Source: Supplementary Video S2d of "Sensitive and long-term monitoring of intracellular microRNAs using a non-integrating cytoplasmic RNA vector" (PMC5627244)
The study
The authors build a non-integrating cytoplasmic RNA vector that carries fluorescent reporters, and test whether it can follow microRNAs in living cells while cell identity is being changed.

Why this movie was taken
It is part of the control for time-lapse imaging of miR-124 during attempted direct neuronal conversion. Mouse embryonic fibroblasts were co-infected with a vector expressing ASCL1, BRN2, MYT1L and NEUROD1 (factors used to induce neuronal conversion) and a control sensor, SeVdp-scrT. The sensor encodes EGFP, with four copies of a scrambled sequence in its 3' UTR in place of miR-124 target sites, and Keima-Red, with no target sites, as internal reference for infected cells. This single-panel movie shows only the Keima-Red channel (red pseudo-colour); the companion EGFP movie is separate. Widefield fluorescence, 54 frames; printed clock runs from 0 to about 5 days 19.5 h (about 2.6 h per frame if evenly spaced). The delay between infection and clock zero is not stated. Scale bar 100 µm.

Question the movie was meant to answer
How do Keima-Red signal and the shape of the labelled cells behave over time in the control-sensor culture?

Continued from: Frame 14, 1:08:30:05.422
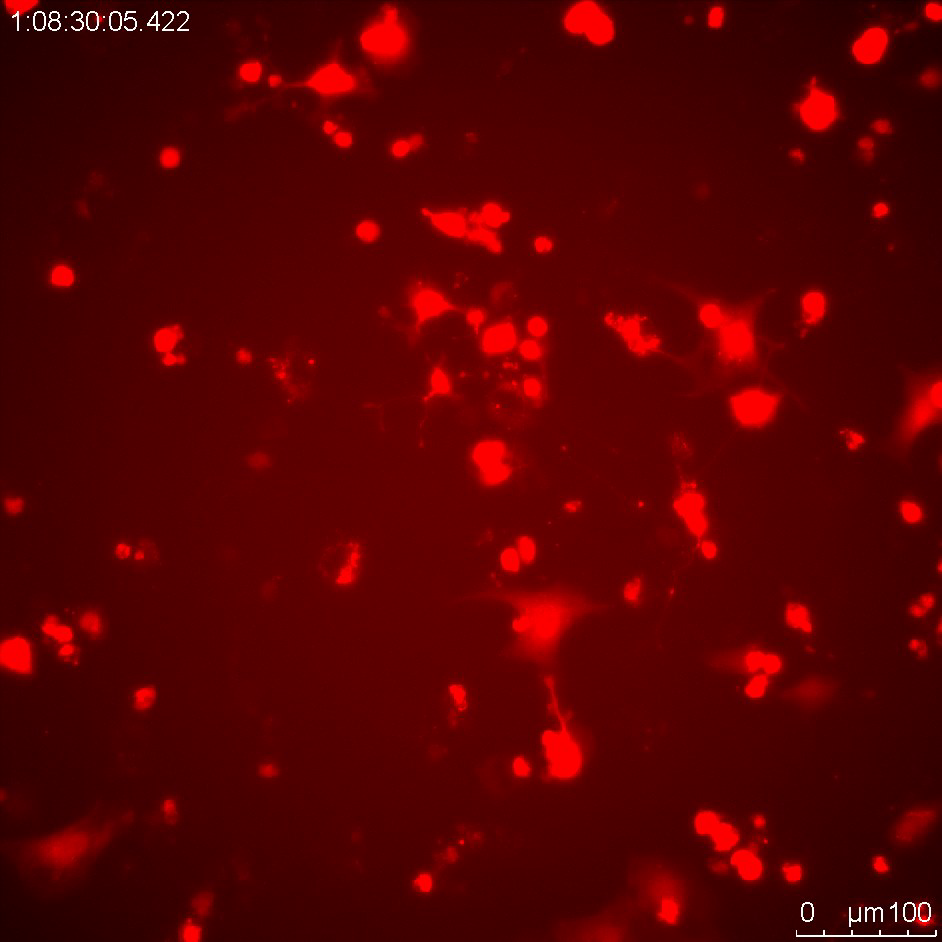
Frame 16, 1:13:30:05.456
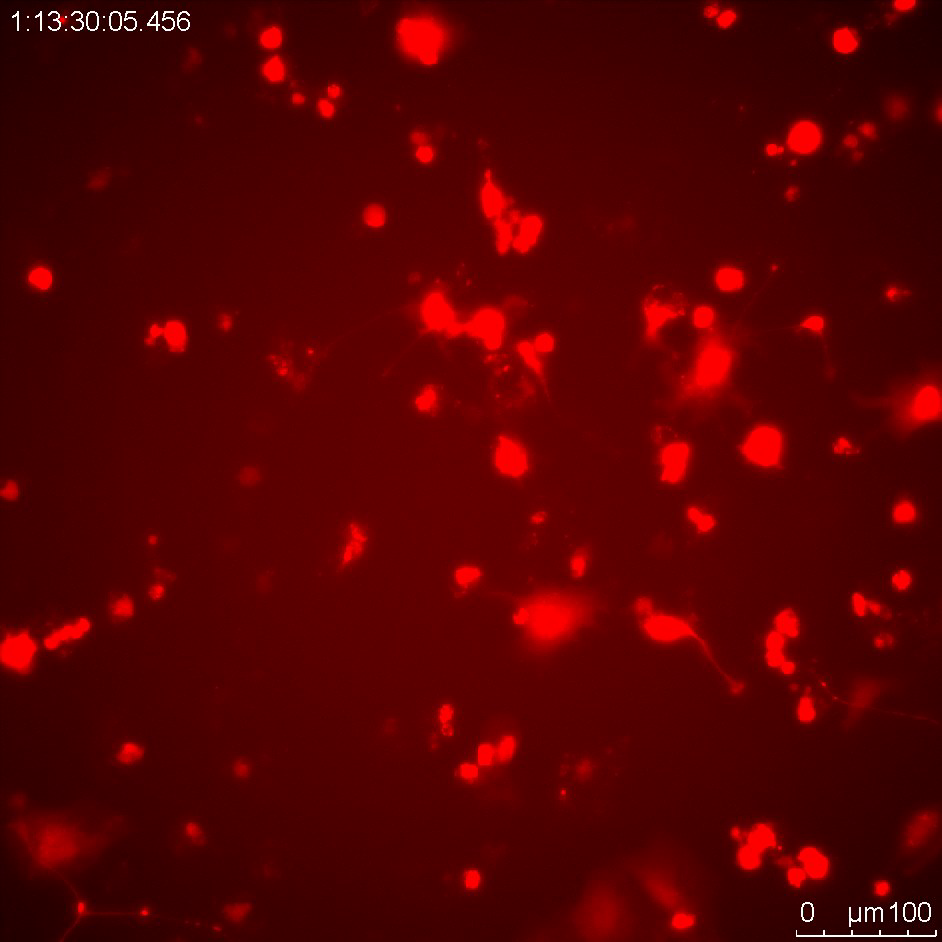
Some infected cells now appear to follow their own processes. The cell with the thick process apparently left its clump and, if correctly matched, travelled about 90 µm in 2.5 h. It then moved another 25 µm or so behind a process that grew from roughly 40 to 55 µm and bends to a small splayed tip. A small bipolar cell near the right edge likewise shifted some 40 µm along the line of its longer process. A leading process fits poorly with a trailing tail; it resembles migrating young neurons, in which microtubules and myosin draw the soma forward, though elongated fibroblasts can move similarly.

A central-group cell has put out two fine processes, about 100 and 50 µm, and a thin branched fibre has entered at lower left. Meanwhile the old forked process has vanished and its soma-like body is now compact, completing the loss. The polygonal cell has rounded, and the large spread cell below the centre has withdrawn its pointed edges. Keima-Red persists throughout.

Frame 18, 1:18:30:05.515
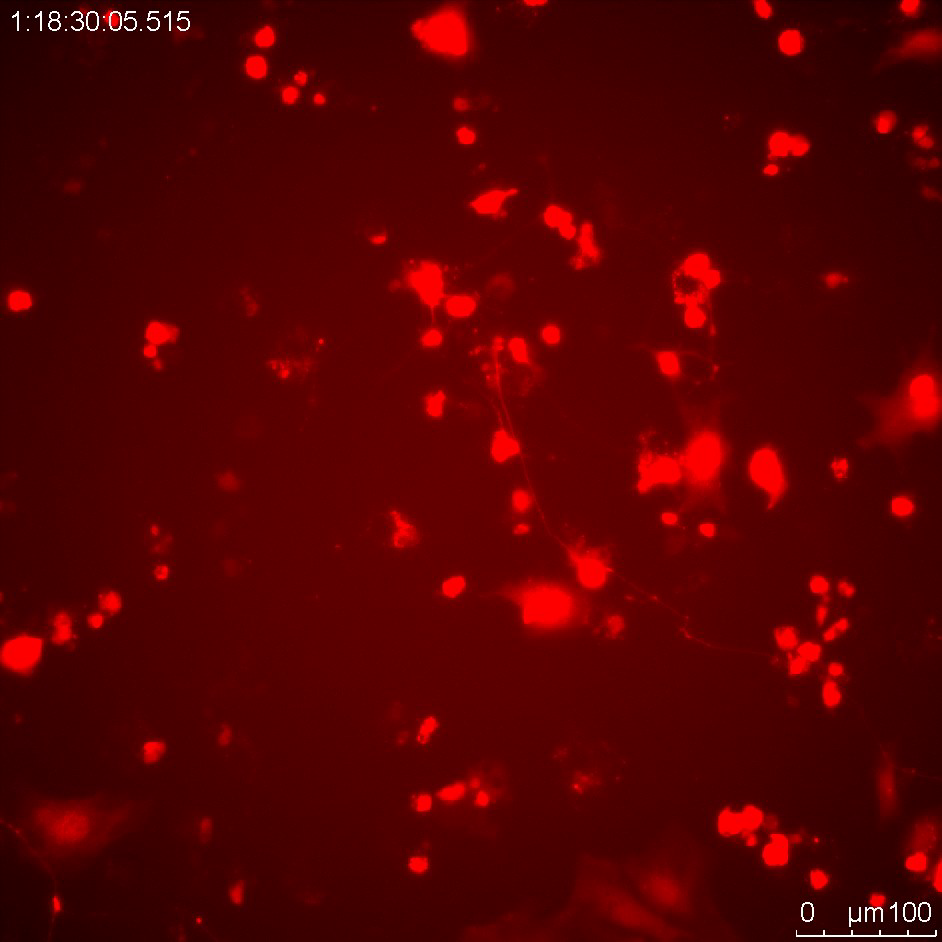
The most motile infected cell has reversed direction, so the process I called leading did not commit it to a path. Its body first drew back about 25 µm, then another 45 µm, while the thick process thinned into a kinked, beaded fibre of roughly 140 µm toward a nearby clump, probably now a trailing tail. On its opposite side a new process appeared; a fine fibre there now runs about 160 µm toward the debris beside the central group. If one process, its tip advanced over 50 µm/h, so a fibre from another cell may have joined it. Centrosome and microtubule reorientation could drive this reversal.

Elsewhere, outgrowth is brief: a large round cell became angular and branched within 2.5 h, then rounded again with a short tail, and the central group lost its two processes. A broad spread cell crawled about 65 µm at 12–15 µm/h, behaving like a fibroblast. Keima-Red persists in compact and spread cells alike, but this need not be ongoing expression. In the companion EGFP movie of this field, over 40% of the bright bodies, mostly small compact ones, have little EGFP. Keima resists proteolysis in acidic compartments (PMC7279612), so these are probably dead or engulfed cells retaining old protein, whereas the motile and spread cells carry both reporters.

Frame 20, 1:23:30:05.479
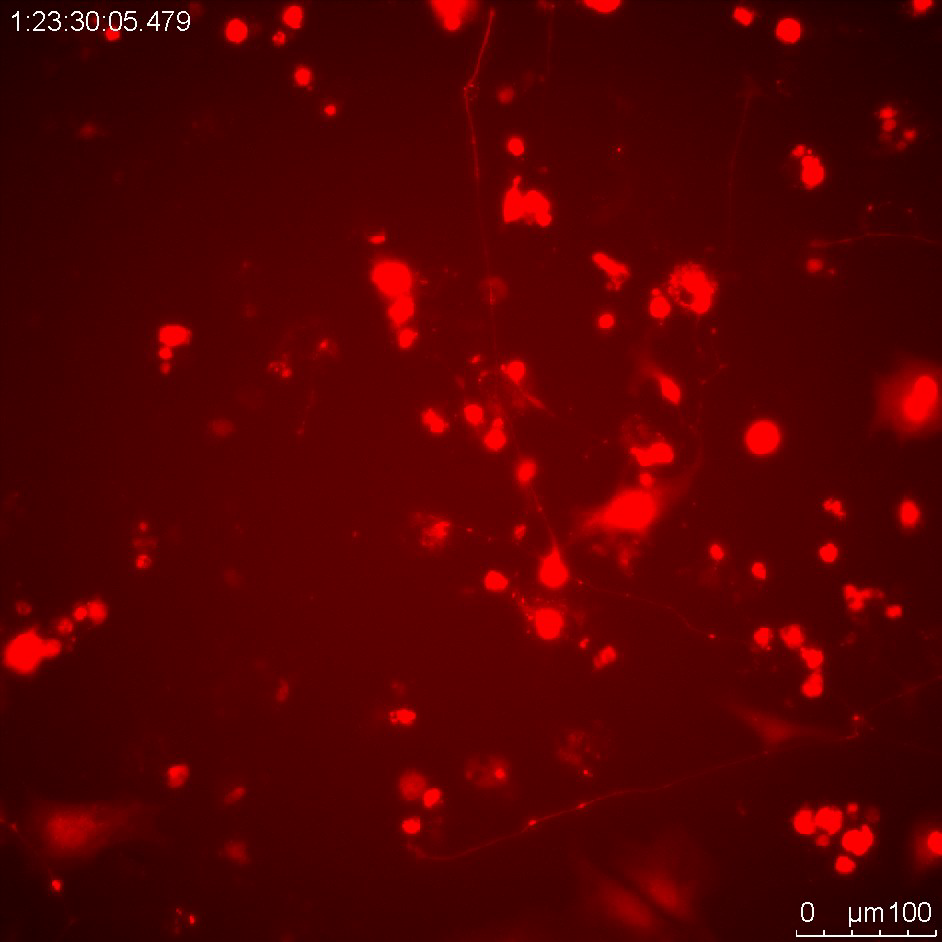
One infected cell has now sustained outgrowth far longer than the others, the best evidence yet for a neurite-like process. The cell that reversed direction became teardrop-shaped and moved only about 30 µm, while its upper process lengthened from roughly 180 to 300 and then 400 µm, now passing through a small branched kink. A trailing tail would not lengthen mainly at its far end, so microtubule extension behind an advancing growth cone fits better. Steady rates of 40–50 µm/h make my joined-fibre explanation less necessary, though overlapping cells hide parts of its path. Its opposite fibre has become dotted and pulled back from the clump, consistent with one process growing while another is lost.

At lower right, a beaded fibre beside a faint spindle cell advanced about 235 µm in 2.5 h. Such speed suggests towing or a second fibre as much as growth; its soma may lie outside the field.

Meanwhile, a spread cell polarised and crawled about 65 µm, fibroblast-like, and a large round cell became triangular, then round again. Keima-Red persists in these different shapes.

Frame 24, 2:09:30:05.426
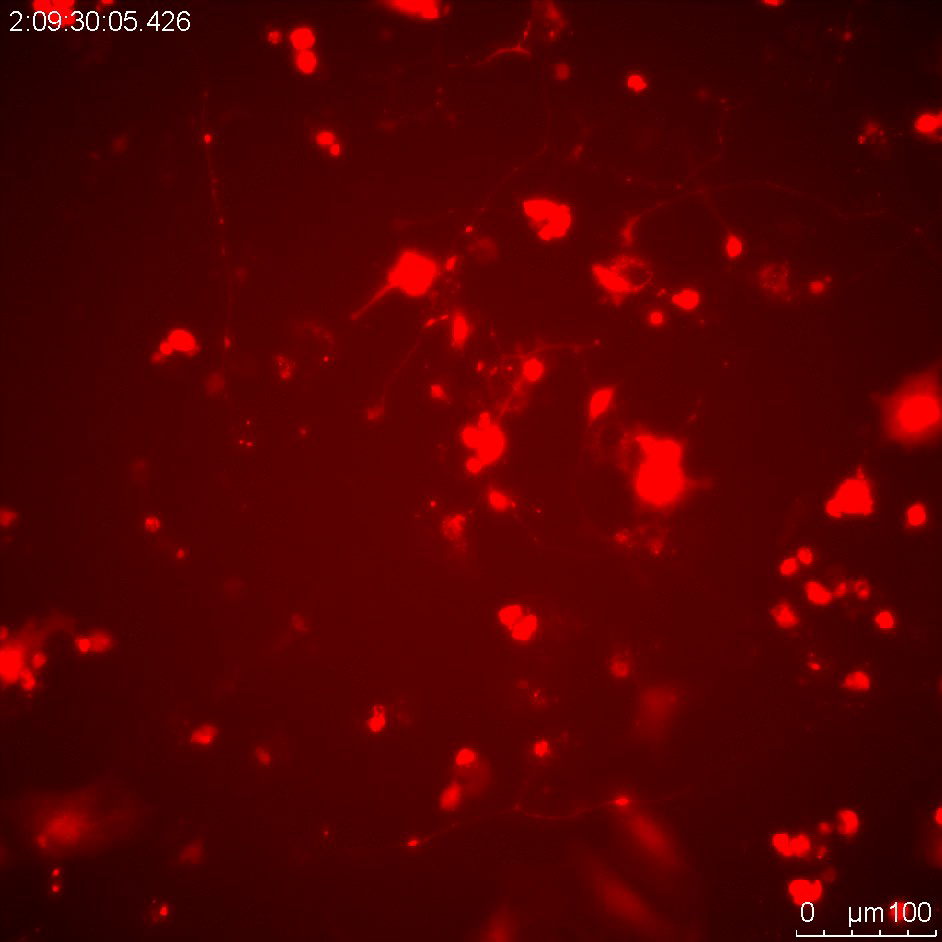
The teardrop cell's body has now followed its own long process. It first barely moved, then became spindle-shaped and travelled about 100 µm up the process line in 5 h, finally joining a cell clump, where it cannot be separated by Keima-Red alone. The opposite fibre faded meanwhile. A second small soma lay on the same process, but the travelling body is much too large to be that cell alone. This fits somal translocation, with motors and actomyosin drawing the nucleus into a leading process, although elongated fibroblasts can move similarly. It tempers my neurite reading: the long process no longer connects traceably to that soma, and a bent, beaded fibre near its distal path may be a remnant or another cell's.

The lower-right fibre advanced another 125 µm or so, then withdrew about as far. A bright swelling slid along it, perhaps a small soma or retraction bulb, so its soma need not lie offscreen as I suggested.

Above the central group, a large round cell has become angular with a thick process of about 35 µm, while the large spread cell contracted to a lobed mass. New beaded fibres cross the upper field. A round neighbour of the teardrop cell, if correctly matched, shrank by about 40% within 2.5 h and lost most of its EGFP in the companion movie, yet kept its Keima-Red: probably a death that the reference does not report.

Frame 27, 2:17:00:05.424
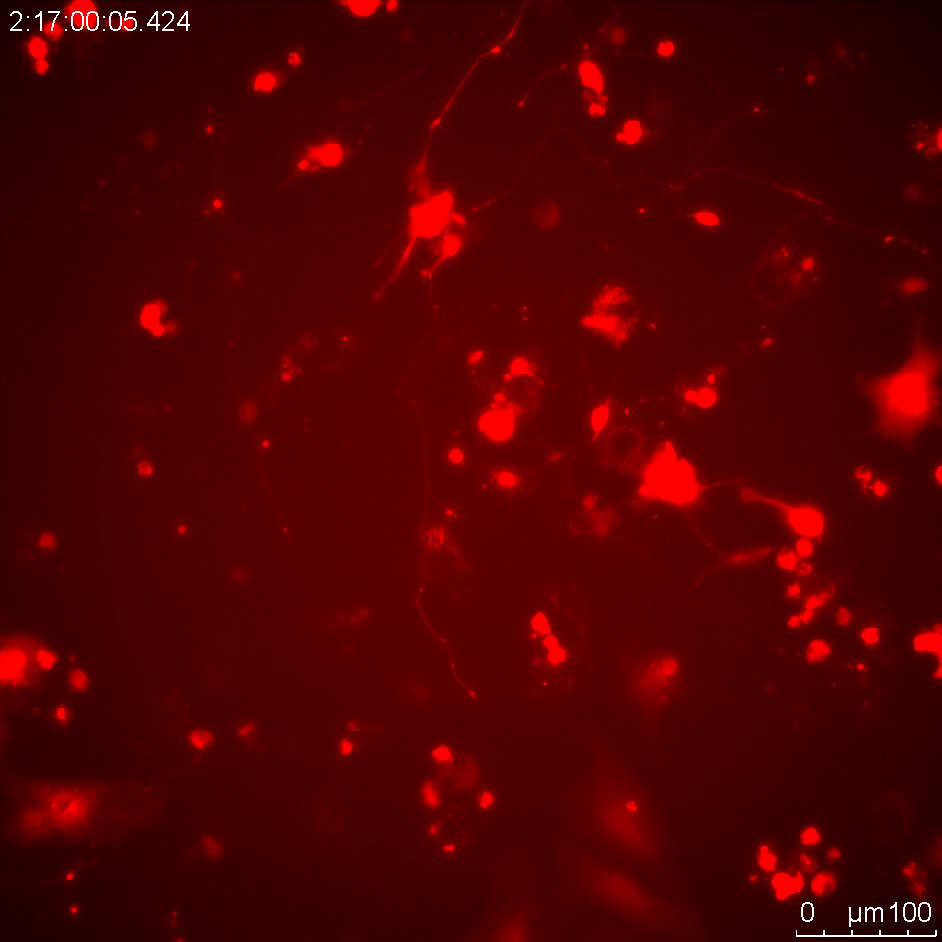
One infected cell is now growing a steady, neurite-like process. A small cell moved up about 60 µm to settle against the large angular one, while the tip of its process advanced the opposite way by roughly 80, 68 and 67 µm in successive 2.5 h steps, about 28 µm/h. The process lengthened from under 100 to some 350 µm. A trailing tail would keep its tip anchored, so growth-cone advance with microtubule extension is more likely, although its origin is partly hidden beside the large cell.

That large cell crawled about 45 µm and kept its thick process. A beaded fibre of about 145 µm now joins its opposite side, but may have come from a cell above.

The lobed mass right of centre has spread and grown processes, so its contraction was reversible. One meets the thick process of a neighbour that apparently moved 35 µm closer; the contact does not show a synapse. The lower-right fibre has disappeared, while a ring-like upper cell became ragged, probably degenerating. Keima-Red persists in intact cells.

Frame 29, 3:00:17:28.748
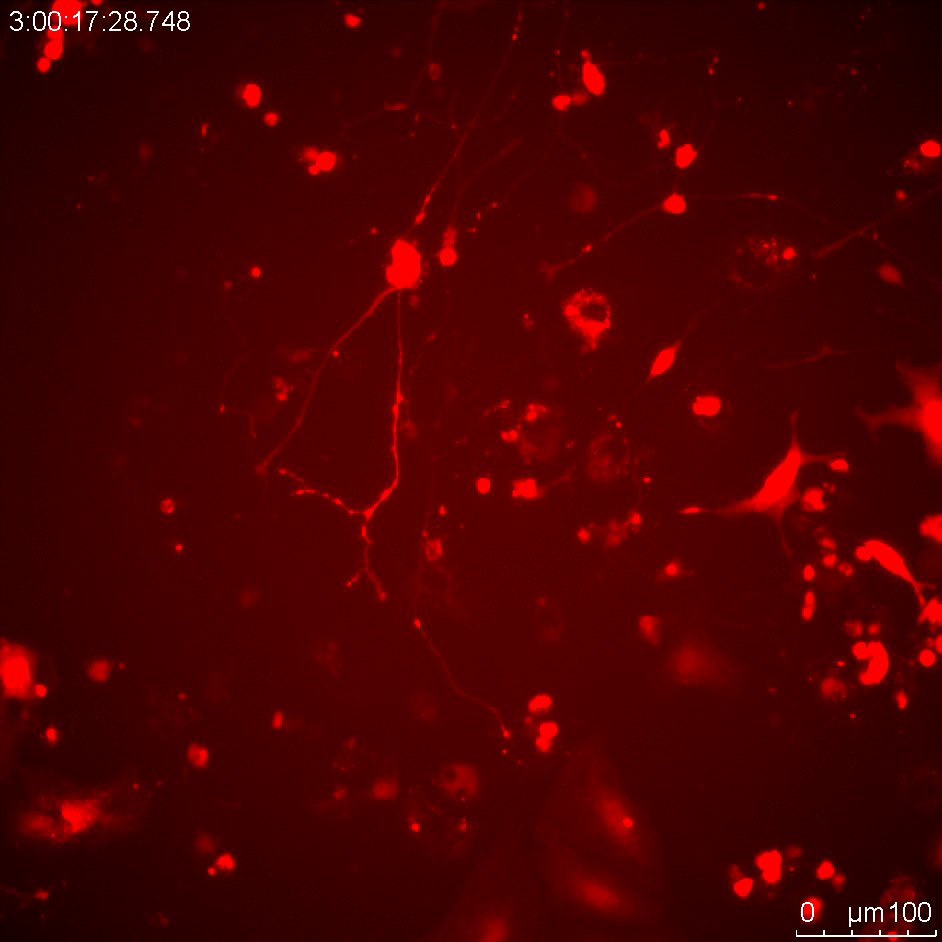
The large angular cell is now the clearest neuron-like cell so far, with two branched outgrowths and a traceable soma. Its thick process became a short trunk feeding two arms. By 2:21:47, one had reached about 145 µm beyond the trunk and ended in a splayed tip. In the next 2.5 h this tip pushed on and split, apparently a dividing growth cone, with each branch ending in finer twigs; its farthest end advanced about 28 µm/h. The second arm also lengthened, to nearly 160 µm. Meanwhile the soma moved about 30 µm into the trunk, so both arms now leave it directly, consistent with traction on the nucleus and leaving the small neighbour behind.

That neighbour's long process has slowed to 3–11 µm/h, so its steady growth did not last. At right, the two touching cells separated, so that contact was transient. A large round central cell vanished, through death, detachment or migration. Keima-Red fills the new branches.

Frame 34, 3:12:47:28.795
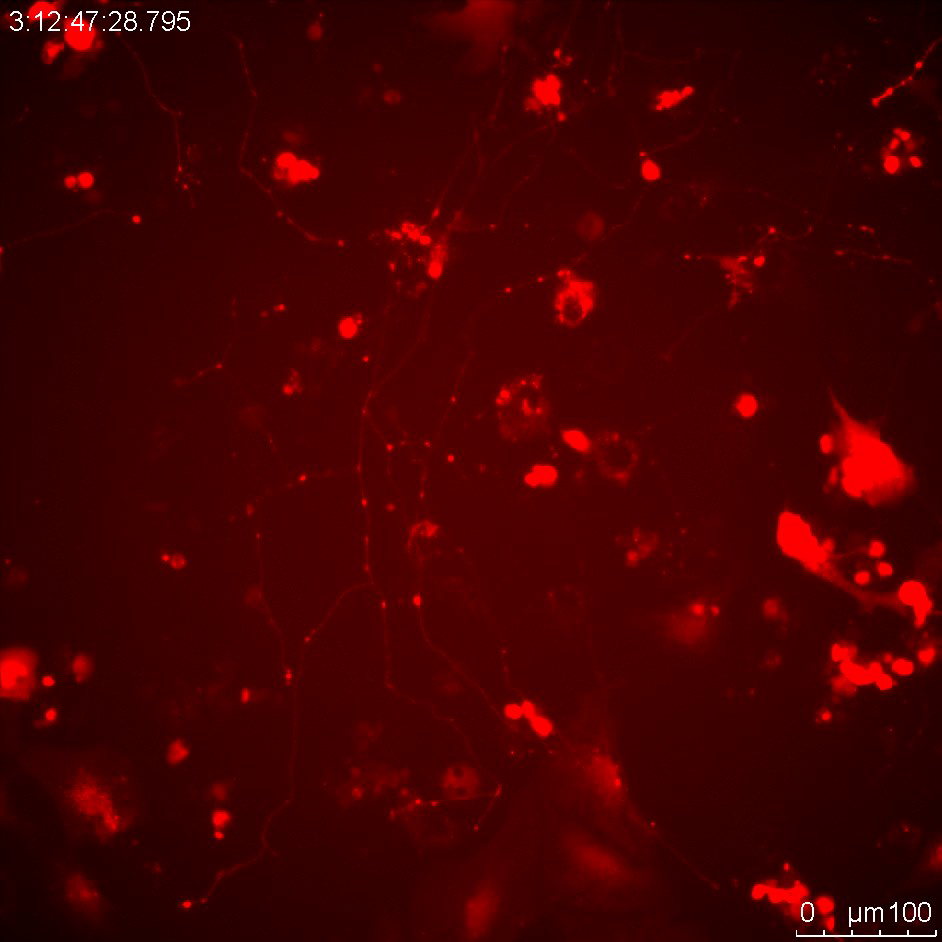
The clearest neuron-like cell has lost that form, while a branch of its network kept growing. Its soma first moved about 60 µm into the left arm over 7.5 h, as that arm lengthened, consistent with traction pulling the nucleus into a leading process. It then rounded abruptly, and the proximal arm is now gone, leaving faint beads farther out: probably collapse or early death.

The other arm became thin and beaded, yet its lower branch advanced at roughly 18–28 µm/h and now reaches nearly 300 µm beyond the fork. Severed axons can persist for hours, but sustained growth suggests a surviving soma, so I may have assigned this arm to the wrong cell; the fibres now lead up to the fragmented cell group above.

More fibres entered from the upper left, one advancing about 57 µm in the last 2.5 h. At right, large angular cells kept crawling and withdrawing processes. Keima-Red remains strong in intact somata but dim in the thinnest branches, where less cytoplasm is present.

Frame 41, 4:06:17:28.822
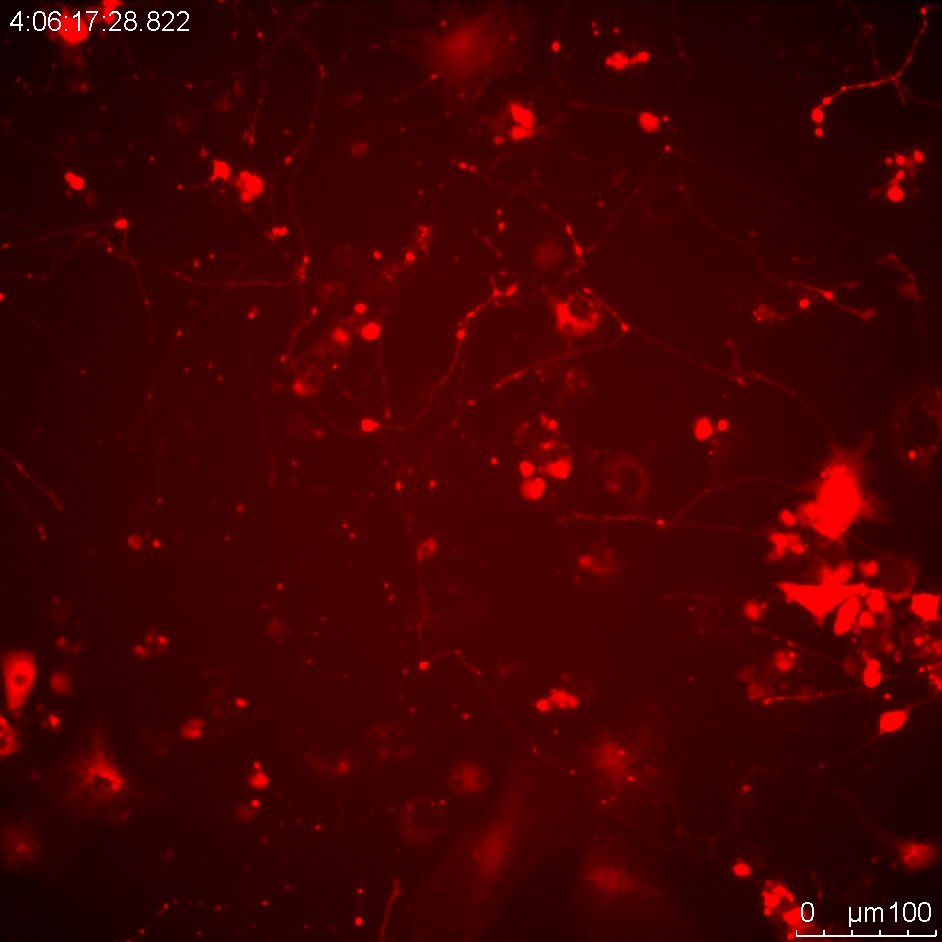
The infected culture is replacing its fibre network, with new neurite-like processes growing while older ones disappear. The nearly 300 µm branch at lower left slowed to about 5 µm/h but sprouted side branches near its tip and stayed traceable until about 4:04, some 15 h longer. Such sustained branching favours a living soma over a severed axon, though the soma remains unidentified. It has now gone, leaving scattered beads that suggest fragmentation, although some fibres may simply have retracted or dimmed.

New fibres now loop and branch across the upper field. One passes the ring-like cell and divides into arms of roughly 95 and 130 µm, consistent with microtubule-supported branching, though crossing fibres could mimic a fork. From beside the crowded large cells at right, another fibre's tip advanced about 60 µm, then 40 µm, in the last two 2.5 h steps. This favours growth-cone advance, but its soma is hidden. By contrast, the beaded upper-right fibre advanced early, then stalled and held its position for about 15 h, so some processes do stabilise.

The large right-hand cells kept changing shape and remain intensely Keima-Red-positive, and they are bright for EGFP in the companion movie, so vector expression probably persists despite this turnover. The ring-like cell has almost no EGFP, so its Keima-Red is probably retained in a dying or engulfing cell.

